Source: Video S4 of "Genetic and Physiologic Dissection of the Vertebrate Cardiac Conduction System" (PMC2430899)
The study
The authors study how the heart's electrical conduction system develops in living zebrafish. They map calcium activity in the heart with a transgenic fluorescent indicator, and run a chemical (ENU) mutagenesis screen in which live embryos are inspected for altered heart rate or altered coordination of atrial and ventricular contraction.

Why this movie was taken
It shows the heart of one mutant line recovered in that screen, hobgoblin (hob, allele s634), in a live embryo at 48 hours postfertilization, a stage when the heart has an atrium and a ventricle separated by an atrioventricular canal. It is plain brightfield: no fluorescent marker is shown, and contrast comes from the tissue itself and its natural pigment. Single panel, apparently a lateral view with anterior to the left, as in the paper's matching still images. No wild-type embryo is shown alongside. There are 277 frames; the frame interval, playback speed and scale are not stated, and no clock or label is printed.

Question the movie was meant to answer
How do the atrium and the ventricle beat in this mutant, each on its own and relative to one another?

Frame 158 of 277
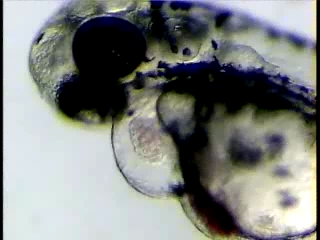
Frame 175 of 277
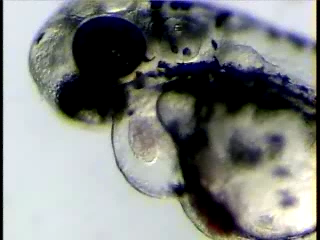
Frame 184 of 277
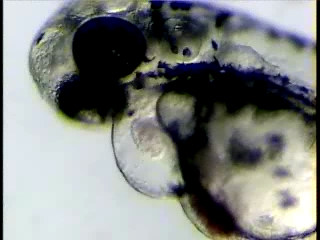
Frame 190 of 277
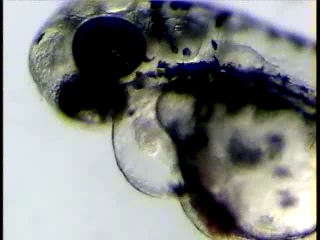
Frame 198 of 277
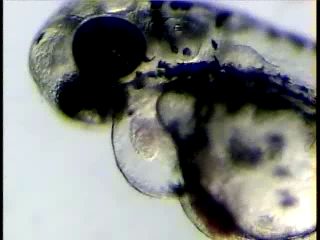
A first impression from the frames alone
A two-squeeze alternation seems to be hidden inside the 4:1 rhythm. Sampled frames 3-5 after the second squeeze of a cycle (157, 259) show blood reaching a broad ventral end swung toward the yolk. Frames at a similar delay after the fourth squeeze (181, 234) look alike as systole starts. After the third squeeze the ventral end is pale and lies farther forward (220, also 118; 165 and 267 near the squeeze itself). The notes explained the third squeeze by a ventricle that was already full, yet the fourth squeeze sends blood to the tip again with no contraction between. Every second impulse may therefore have a different mechanical effect. Possible causes are two-level block (2:1 at the canal, then 2:1 at the ventricle), alternating atrial strength, canal muscle contracting on alternate beats, or a weak ventricular response after the second squeeze. Passive swinging and refilling remain possible, and early systole complicates the comparison with the fourth squeeze.

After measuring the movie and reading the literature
Every second squeeze moves the blocked ventricle more
In one mutant fish embryo whose ventricle beats fully only once per four squeezes of the atrium, the second of the four squeezes, in all five cycles measured, is followed by a larger, held movement of the ventricle and a slight shift of the body that the third squeeze lacks; this may be a weak hidden beat, but no electrical or calcium test exists to show it.

In this one hob embryo the atrium squeezes every 12.8 frames and the ventricle beats fully once per 51 frames, an exact 4:1. The first reader suspected a two-squeeze alternation within it. Measurement confirms the alternation; its cause is untested.

No calcium, voltage, outflow blood-flow or second-embryo data exist for this rhythm, and the one proxy for emptying, darkness over the ventricle, does not fall after the second squeeze.

What is seen is clear. Counting from a full ventricular beat, the second squeeze lengthens the ventricle and sends blood to its tip, the third barely does, and the fourth does so again and is followed by the full beat. Tip lengthening is 7.3, 1.75 and 5.4 px, and the third response lies below the second and fourth in five of five cycles. Squeezes three and four start from similar tip length and blood, yet differ one frame before the atrial peak. A smooth filling curve does not give small then large. The atrial region shows no matching alternation, though the ventricle overlaps it.

After the second squeeze the tip stays extended for about eight frames. At one angle the front wall continues inward, at another it only holds; after the third squeeze it springs back at both. The trunk shifts by 0.10-0.19 px in five of five cycles, in the direction seen after the full beat, and in none of four after the third squeeze. The outflow region changes likewise in five of five, but ear and yolk-side regions do so too after rigid movement is removed, so this is not evidence for ejection.

A weak or partial ventricular contraction, alternating with full beats in a 2:1 pattern, is my leading reading at about even odds. Against it, the front and yolk-side edges move as in a swing, the release coincides with the third squeeze, and no emptying is seen. Canal muscle contracting on alternate squeezes, or passive swing and refill, remain possible.

The paper describes hob as AV block with wild-type contractility; Fig 7C maps calcium stopping at the canal, apparently in one beat, and Fig 8 and Table 1 add no ratio. The nearest other paper opened, a review, repeats this description and lists 2:1 block and alternans in other mutants. What is left as new is a measured difference between successive unanswered squeezes in one embryo: a new case of known kinds.

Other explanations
(a) Two-level block, canal muscle contracting on k2 and k4 only, ventricle silent after k2: about 20%. For: explains the tip push before systole at k2 and k4. Against: does not by itself give the 8-frame hold. Not separable here from the leading reading at the canal level.
(b) Passive swing, refill and recoil: about 22%. For: k2 fills an incompletely filled chamber; front and yolk-side edges move together as in a swing; body and neighbouring tissue move too; ROI darkness shows no emptying. Against: k3 and k4 start from similar tip states yet differ threefold in 5/5 cycles; trunk shift begins after the atrial peak.
(c) Alternating atrial strength: about 6%. Atrial-region drop 0.158 (k2), 0.150 (k3), 0.083 (k4), not alternating as required; yolk moves with all four squeezes. Caveats: the ventricle overlaps this region; the k4 peak appears about 1.4 frames early; refill before k4 is lower (1.22 vs 1.30-1.32).
(d) Compression, repeated frames, drift: about 2%. Events recur each cycle on the beat period; repeats lie 75 frames apart and were removed.

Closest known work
PMC2430899 (source, opened): same mutant and movie; AV block only.
PMC8779270 (opened at passages), nearest other paper opened: zebrafish arrhythmia review; repeats hob as 'AV block at 48 hpf, silent ventricle at 96 hpf'; lists breakdance with 2:1 block and action-potential alternans in pln mutants. Left as new: a measured difference between successive unanswered squeezes within the 4:1 rhythm of one hob embryo.
Not opened, abstract openings from searches only: PMC6393571 and PMC4722014 (human ECGs, varying 2:1 and 4:1 conduction, multilevel block); PMC5786340 and PMC8539281 (pulsus alternans, cellular alternans models); PMC8660846 (zebrafish pln R14del, adult hearts).

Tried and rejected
Front-wall tracking at y=135 jumped between two dark lines, replaced by radial edges. Optical flow on the folded movie drifted up to about 4 px per cycle, not used. Tip red/green chroma too noisy. Whole-heart absorbance cannot isolate ejection because the atrium overlaps, and it showed no emptying. Whole-movie 26-frame power is not evidence alone, as the 51-frame beat has harmonics. Outflow specificity: rejected, because ear and yolk-side regions also project on their k4 change after rigid-shift removal; only the forebrain gave no consistent k2 response.

